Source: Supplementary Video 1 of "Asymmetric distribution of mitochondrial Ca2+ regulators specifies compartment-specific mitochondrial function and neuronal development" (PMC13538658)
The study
The authors culture mouse cortical pyramidal neurons, stimulate them electrically, and compare how mitochondria in axons and in dendrites handle calcium, and which proteins are involved.

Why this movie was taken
It is part of the basic comparison of unmodified neurons, 15–21 days in culture. Neurons express mito-jGCaMP8m, a calcium sensor in the mitochondrial matrix (brighter when matrix calcium rises), shown in a blue-to-green colour scale; the mScarlet cell filler is not shown. Top left: an axonal mitochondrion; bottom left: a dendritic one. Right: the intensity trace for each, drawn as the movie runs (time in min:s; the two intensity axes differ slightly). Ten 1-ms pulses at 10 Hz are given during the recording through a glass electrode near the axon or dendrite, with low tetrodotoxin to suppress spontaneous activity. Widefield camera imaging, one frame per 0.5 s, about 2 min 40 s. Scale bars are drawn but their length is not stated for the video (5 µm in the matching figure).

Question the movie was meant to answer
How does matrix calcium change over time around a brief stimulus in an axonal and a dendritic mitochondrion, and do the two differ?

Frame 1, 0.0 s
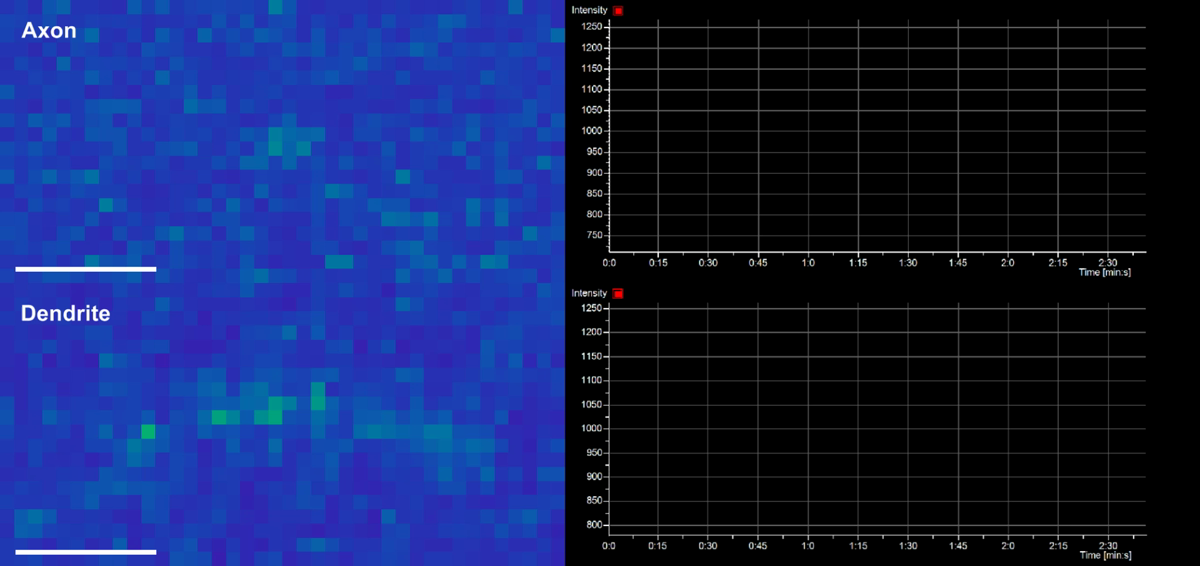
Two mitochondria, one in an axon and one in a dendrite of cortical pyramidal neurons, are sitting at rest with low matrix calcium. Mito-jGCaMP8m is barely above background in both. The axonal mitochondrion is a faint, compact patch, while the dendritic signal is a patchy, elongated streak. This fits the short axonal and long tubular dendritic mitochondria known from cortical pyramidal neurons (PMC6258764), although a sensor this dim cannot outline either organelle reliably. Neither trace has begun, so there is no baseline or response to compare yet.

In neurons generally, spikes open voltage-gated calcium channels, and the calcium that enters crosses the outer mitochondrial membrane through VDAC. The strongly negative matrix potential then pulls it through the uniporter, MCU, whose MICU partners raise its activity as outside calcium rises; whether they also plug the channel at rest is disputed (PMC8437439). Matrix calcium stimulates dehydrogenases and so helps match ATP supply to activity. Phosphate buffering and slower efflux, in many cells largely through sodium–calcium exchange (NCLX), bring free calcium back down.

Ten pulses over about one second will test this balance in each compartment. The height of each rise should reflect local calcium supply and uniporter gating, and its decay should reflect buffering and extrusion. Tetrodotoxin limits spontaneous firing, which probably helps keep the matrix quiet now.

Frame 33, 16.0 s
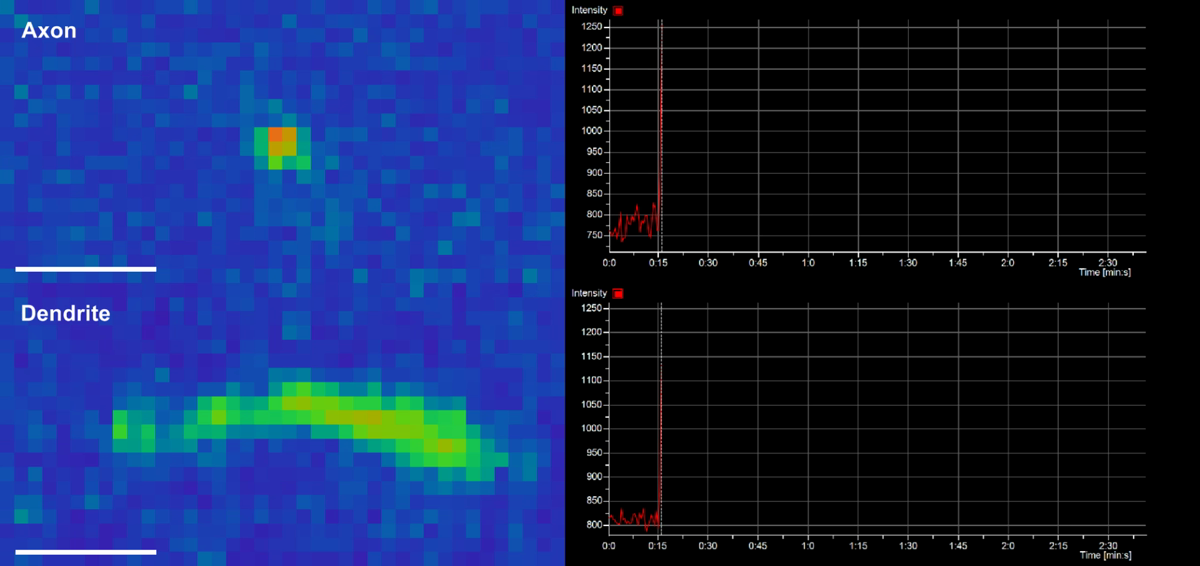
Both matrices have just taken up calcium in response to the pulse train, which the movie marks at 15.0–15.5 s. Until then mito-jGCaMP8m stayed near baseline in each, with larger flicker in the small axonal mitochondrion. Both signals began to climb by 15.5 s and turned almost vertical by 16 s, so uptake keeps pace with the one-second train and low tetrodotoxin has not prevented it. Calcium probably entered through voltage-gated channels, as matrix uptake in cortical pyramidal neurons seems to require (PMC8906805), and reached the matrix through MCU. In dendrites the ER may add to it: in the same study's companion recordings, CPA, presumably the ER pump blocker cyclopiazonic acid, abolished a dendritic mitochondrion's second response but spared an axonal one's.

The brighter sensor now confirms a compact axonal mitochondrion and a long dendritic one. The dendritic matrix is filling from one end. At 15.5 s only that end had clearly risen; by 16 s this half had risen about twice as far as the rest. Calcium may be arriving there first through local entry or ER release, or a wave may be moving along; two frames cannot separate these. A dim gap near the other end could mean two neighbouring mitochondria, but the stretches on either side of it are loading in step.

At 0.5 s per frame, neither compartment clearly leads. Peak heights cannot be ranked yet, and the decay will be the more telling comparison.

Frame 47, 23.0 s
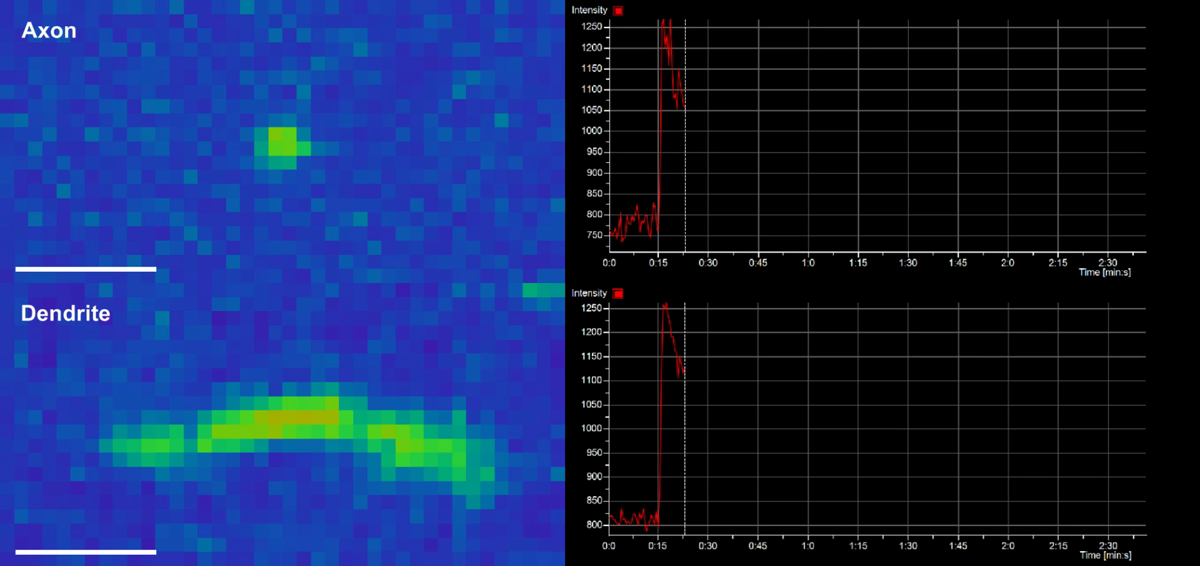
Both mitochondria have passed from net uptake to slow recovery: calcium supply has probably fallen off after the one-second train, so MCU influx drops and efflux and phosphate buffering now lower free matrix calcium. NCLX is a likely exit in the axon, where its loss slows matrix efflux in hippocampal neurons (PMC8172942); the dendritic route is less certain, because the same study reports that NCLX knockdown leaves dendritic release unaffected. The dendritic mito-jGCaMP8m signal kept rising to a peak near 17 s, whereas the axonal signal was already near its maximum at 16 s. That short lag comes from the late-filling half of the dendritic mitochondrion, which caught up by 16.5–17 s, and not from a slower start. Both have since declined over seconds. jGCaMP8m releases calcium far faster than this, so the slow fall probably reflects the matrix.

The axonal signal has lost a little over a third of its rise and the dendritic a little over a quarter. Flicker in the small axonal mitochondrion makes this only a hint that it clears faster.

The dim gap persists at full load, which keeps two neighbouring mitochondria, or one constricted one, possible. The stretches on either side of it filled together, so the gap does not explain the lag.

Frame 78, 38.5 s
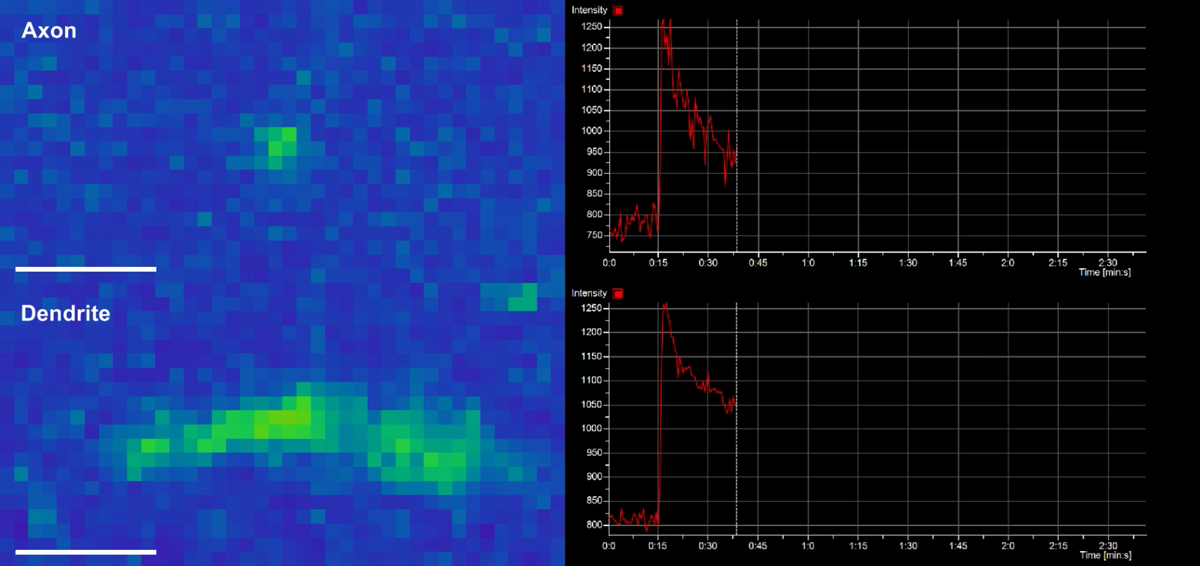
Both mitochondria are still unloading calcium, but the dendritic matrix has slowed markedly and is holding on to more of its load. Dendritic mito-jGCaMP8m fell quickly until about 21 s, then much more slowly, so a little over half its rise remains. The axonal signal kept dropping and has lost about two-thirds of its rise. That gap now exceeds most of the axonal flicker, strengthening the earlier hint of faster axonal clearance.

A fast fall followed by a slow tail is also known from cortical pyramidal somata after strong firing (PMC8906805). Here it probably means that efflux slows as free calcium falls, while calcium leaving phosphate complexes replenishes it. The dendritic mitochondrion may have taken up more total calcium, have less export capacity for its volume, or still face raised cytosolic calcium; these traces cannot separate those options.

The dim gap has become shallower but has not closed. One dendritic half is dimmer and also broader as it drifts out of focus; summed across its width, it has lost about as much signal as the rest, so there is no real sign of faster local clearance.

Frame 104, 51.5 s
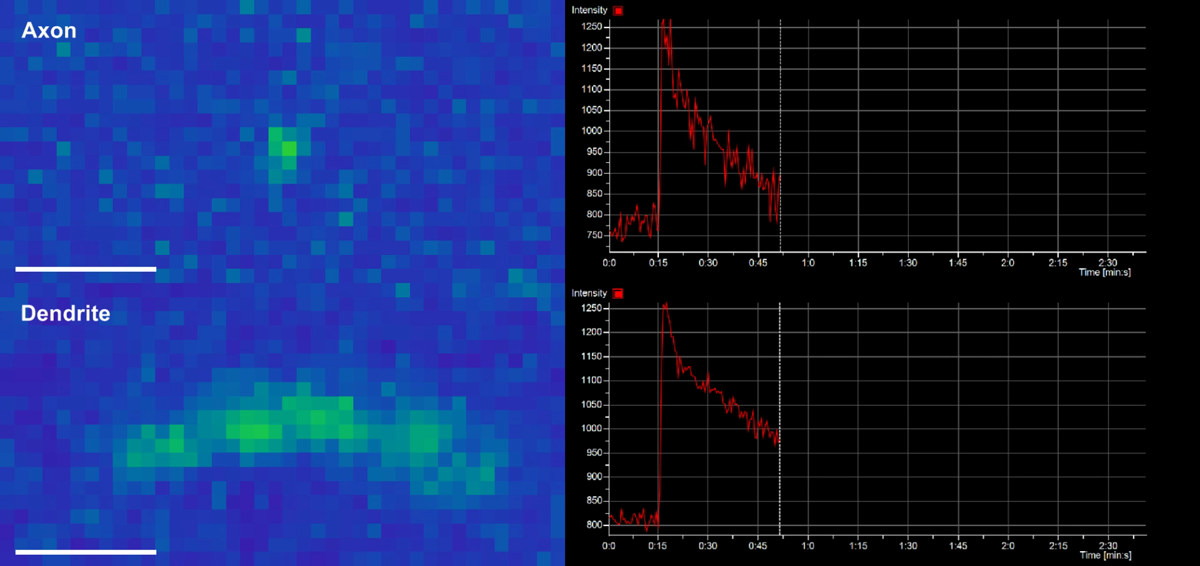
The axonal matrix is now approaching rest while the dendritic one still holds a substantial load. Averaging through its flicker, the axonal mito-jGCaMP8m signal has lost more than four-fifths of its rise, with single dips into the baseline range; the dendritic signal has lost about 60%. Neither trace shows a second rise, so no further large calcium entry is evident.

Since about 21 s the dendritic trace has been almost a straight ramp. Calcium released from phosphate stores could hold free calcium near a level where efflux runs almost steadily, but the dendritic mitochondrion has also been blurring as it leaves focus since about 35 s. Its signal summed over a wider area falls little after about 43 s, so the late part of the ramp is probably steeper than the real loss of calcium. Over this interval, the axonal mitochondrion shed nearly half its remaining signal and the dendritic one under a third, an estimate that the blur would inflate. That favours faster fractional clearance in the axon, without identifying the exporter.

Dendritic fluorescence dimmed in step along the whole length, so no region is clearing separately. The dim gap has faded into the blur.

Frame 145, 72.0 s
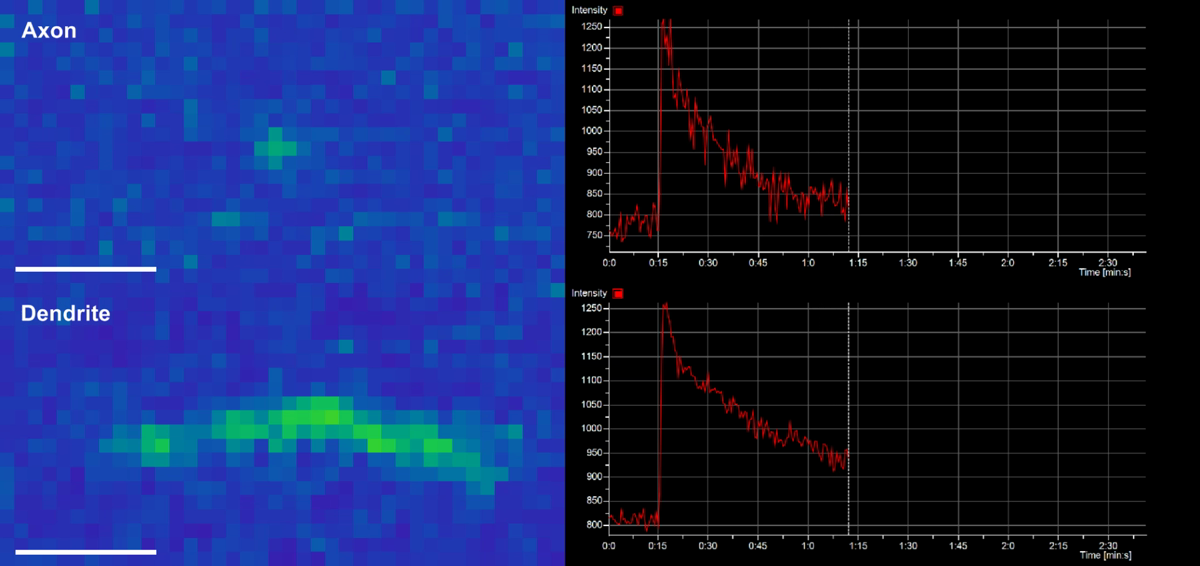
The axonal matrix has nearly stopped unloading, while the dendritic matrix is still clearing calcium. Axonal mito-jGCaMP8m has levelled off since about 55 s, roughly an eighth of its rise above the pre-stimulus level. A small calcium load may linger where efflux balances residual entry, but this signal was already creeping up before the pulses, so part of the offset could be drift. The dendritic signal has lost about 70% of its rise and is still falling.

The dendritic decline now averages about half its earlier slope, so the straight ramp I described may be bending as efflux runs down; a brief bump near 55 s coincides with the mitochondria coming back into focus, which makes both the bump and the slope uncertain biologically.

In that sharper view the dim gap returns, so its earlier closure was probably blur, and two neighbouring mitochondria, or one constricted one, are again plausible. Both segments still hold calcium, so slow clearance is not confined to one.

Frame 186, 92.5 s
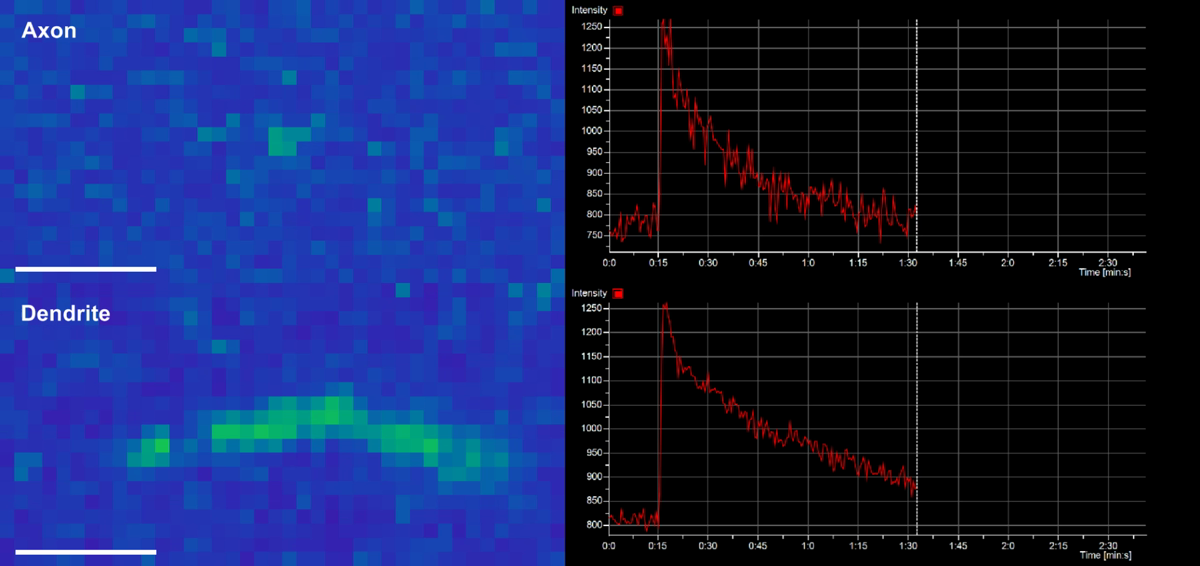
The axonal matrix has finished unloading within the resolution of its flicker, while the dendritic matrix is still emptying. Axonal mito-jGCaMP8m slipped from its shelf at about 75 s and has since fluctuated within the pre-stimulus range, roughly a minute after the pulses. The lingering axonal load balanced by residual entry that I suggested earlier was therefore not a lasting steady state; it was probably a slow final phase of efflux, or drift.

The dendritic signal has lost about 85% of its rise but remains above rest more than 75 s after the stimulus. Its slope has barely changed since about 50 s, so efflux is not clearly running down as I proposed. It lost almost half its remaining signal here, against under a third in the previous 20 s. Phosphate-bound calcium may be nearly spent, leaving less to replenish the free pool, but cooperative sensor binding or bleaching could produce the same late steepening.

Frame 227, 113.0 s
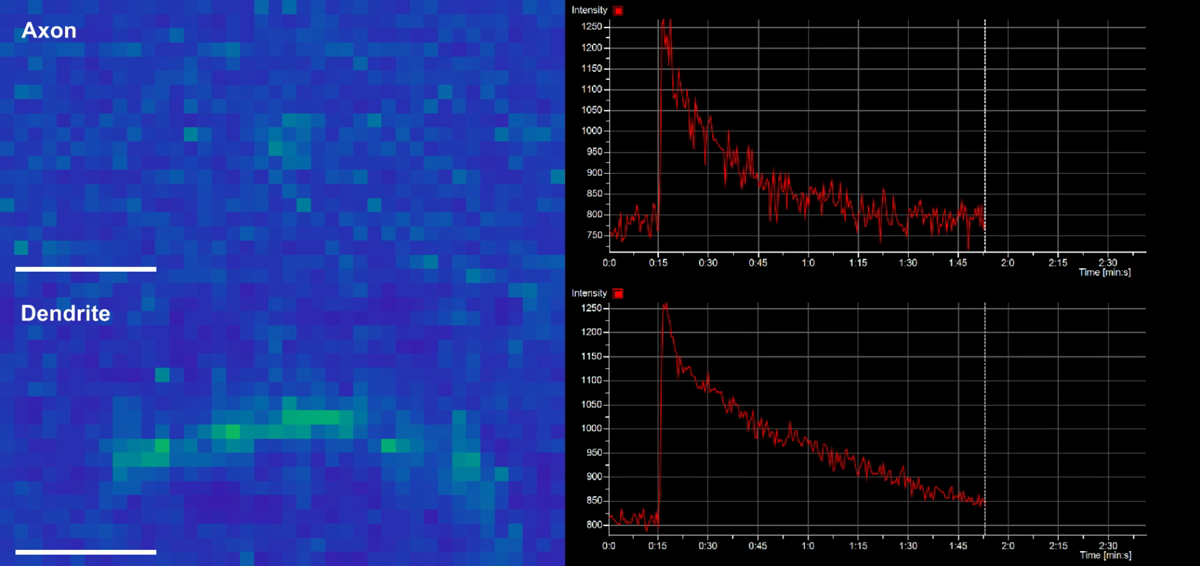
The dendritic matrix is nearing rest, and its unloading is now clearly slowing, while the axonal matrix is simply holding at rest. Dendritic mito-jGCaMP8m has lost a little over 90% of its rise. Its decline flattened after about 97 s, leaving it slightly above the pre-stimulus level almost 100 s after the pulses.

It again lost about half its remaining signal in 20 s, as in the previous interval. That steady fraction fits efflux falling in proportion to the free calcium left, as expected of any exporter working well below saturation. It does not point to NCLX: the same study reports that NCLX knockdown leaves dendritic release unaffected, so another route may carry much of this load. It weakens my suggestion of a late steepening from spent phosphate stores, though this near baseline the fraction is imprecise.

The axonal signal has stayed in its resting range, apart from a single-frame dip near 108 s, so its recovery is stable, with no sign of renewed uptake. Not settling below baseline argues against heavy bleaching there, but bleaching in the dendrite remains untested. The dendritic gap flickers in single frames but persists when several are averaged. It is therefore a lasting thin or empty stretch, either a constriction or the space between two mitochondria.

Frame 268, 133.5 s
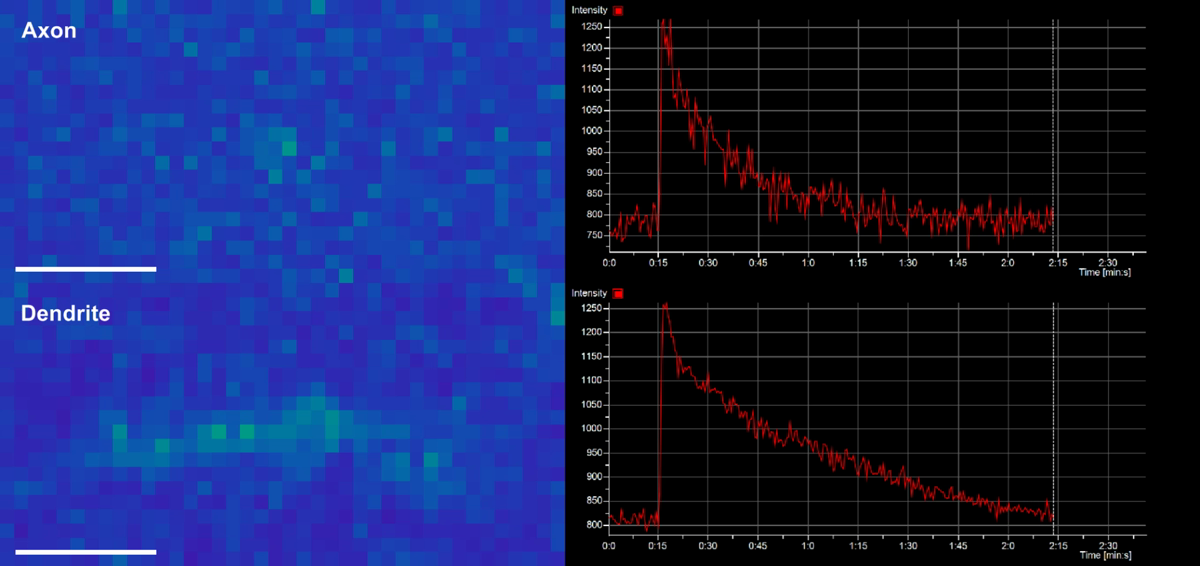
The dendritic matrix has now almost emptied: dendritic mito-jGCaMP8m slid into the upper part of its pre-stimulus range at about 120 s and has since barely declined. Roughly 95% or more of its rise is gone; a one-frame upward spike near 132 s reversed at once, so it does not indicate new uptake. The axonal mitochondrion has stayed at rest throughout.

The dendritic mitochondrion therefore needed about 105 s to return near rest, against about a minute for the axonal one. Both recovered, so neither matrix was left overloaded, and efflux and residual entry have probably come close to balance again. Slower dendritic recovery could keep calcium-sensitive dehydrogenases active longer after brief activity, although metabolism is not measured here.

I called dendritic bleaching untested; the signal settling no lower than its starting range now argues against strong bleaching, but mild bleaching could still hide a small remaining load.

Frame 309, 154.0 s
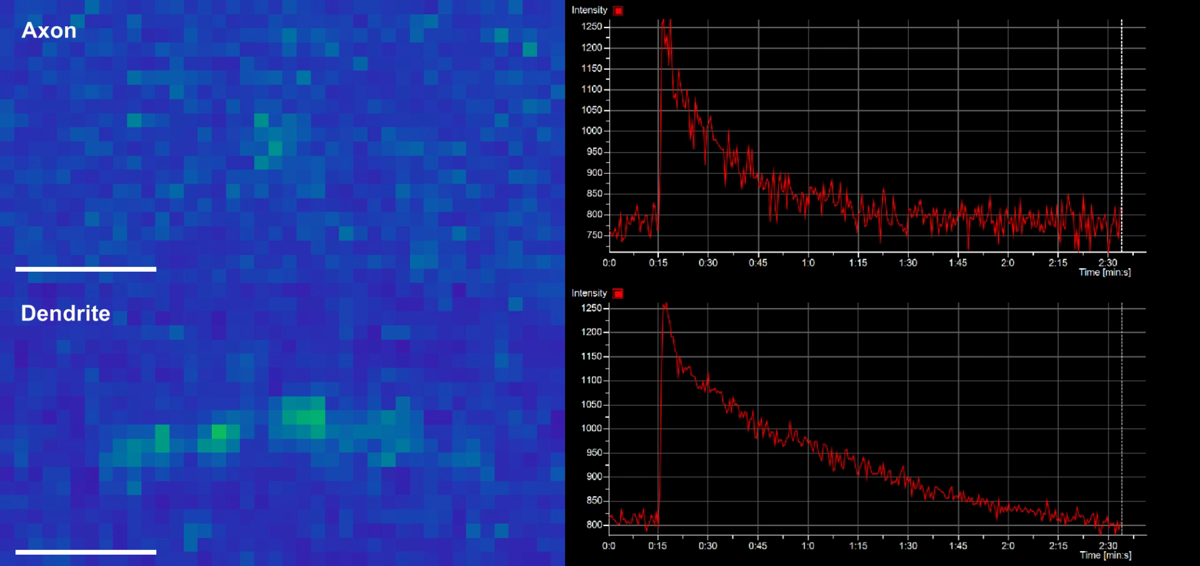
The dendritic matrix has now finished unloading as far as this sensor can show, and both mitochondria are back at rest. Dendritic mito-jGCaMP8m crossed the middle of its pre-stimulus range at about 137 s, roughly two minutes after the pulses, and kept creeping down into the lower half of that range. My argument against strong bleaching there still holds, but a slight fall from bleaching or background now looks likelier; defocus does not, because the dendritic outline is sharp here. A real calcium undershoot, with efflux briefly outpacing entry, is possible but less likely. The exact end of clearance is therefore uncertain.

The axonal mitochondrion shows deeper single-frame dips after about 138 s, but its average is little changed, so these are probably noise or movement, not calcium pulses. The brighter dendritic patches have no matching rise in the trace, so they do not indicate new uptake.

In this pair, then, both matrices load within about a second or two, but the dendritic one takes roughly twice as long to clear. That difference probably lies in efflux, buffering or lingering cytosolic calcium, which this movie cannot separate.

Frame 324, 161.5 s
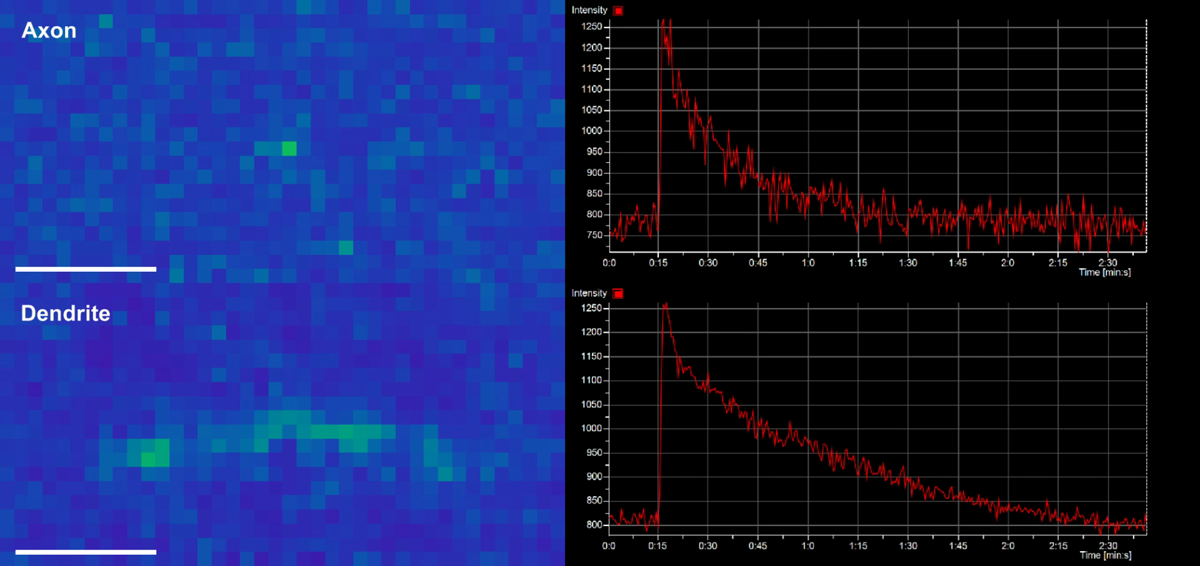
Both matrices are holding at rest, with no renewed calcium uptake. Dendritic mito-jGCaMP8m stopped creeping down and hovers around 804, within its pre-stimulus range. Bright patches along the dendritic mitochondrion shift from frame to frame without a matching rise in the trace, so they are probably noise in a dim signal. The axonal average is also steady within its resting range.

The dendritic average has stayed about 8 units below its pre-stimulus mean since about 145 s. That is only about 2% of the rise, but it is too steady for flicker. The area around the mitochondrion dimmed slightly as well, so a falling background or mild bleaching explains it better than a calcium undershoot.

Judging clearance by half-decay avoids the uncertain endpoint: about 12–16 s after the pulses in the axon and 24–27 s in the dendrite, the same roughly twofold gap. The axonal trace touches the top of its axis, so its peak may be slightly cut off, and loading cannot be ranked safely. The clear difference in this one pair is how long calcium stays, which probably prolongs any metabolic boost in the dendrite; its molecular cause remains open.

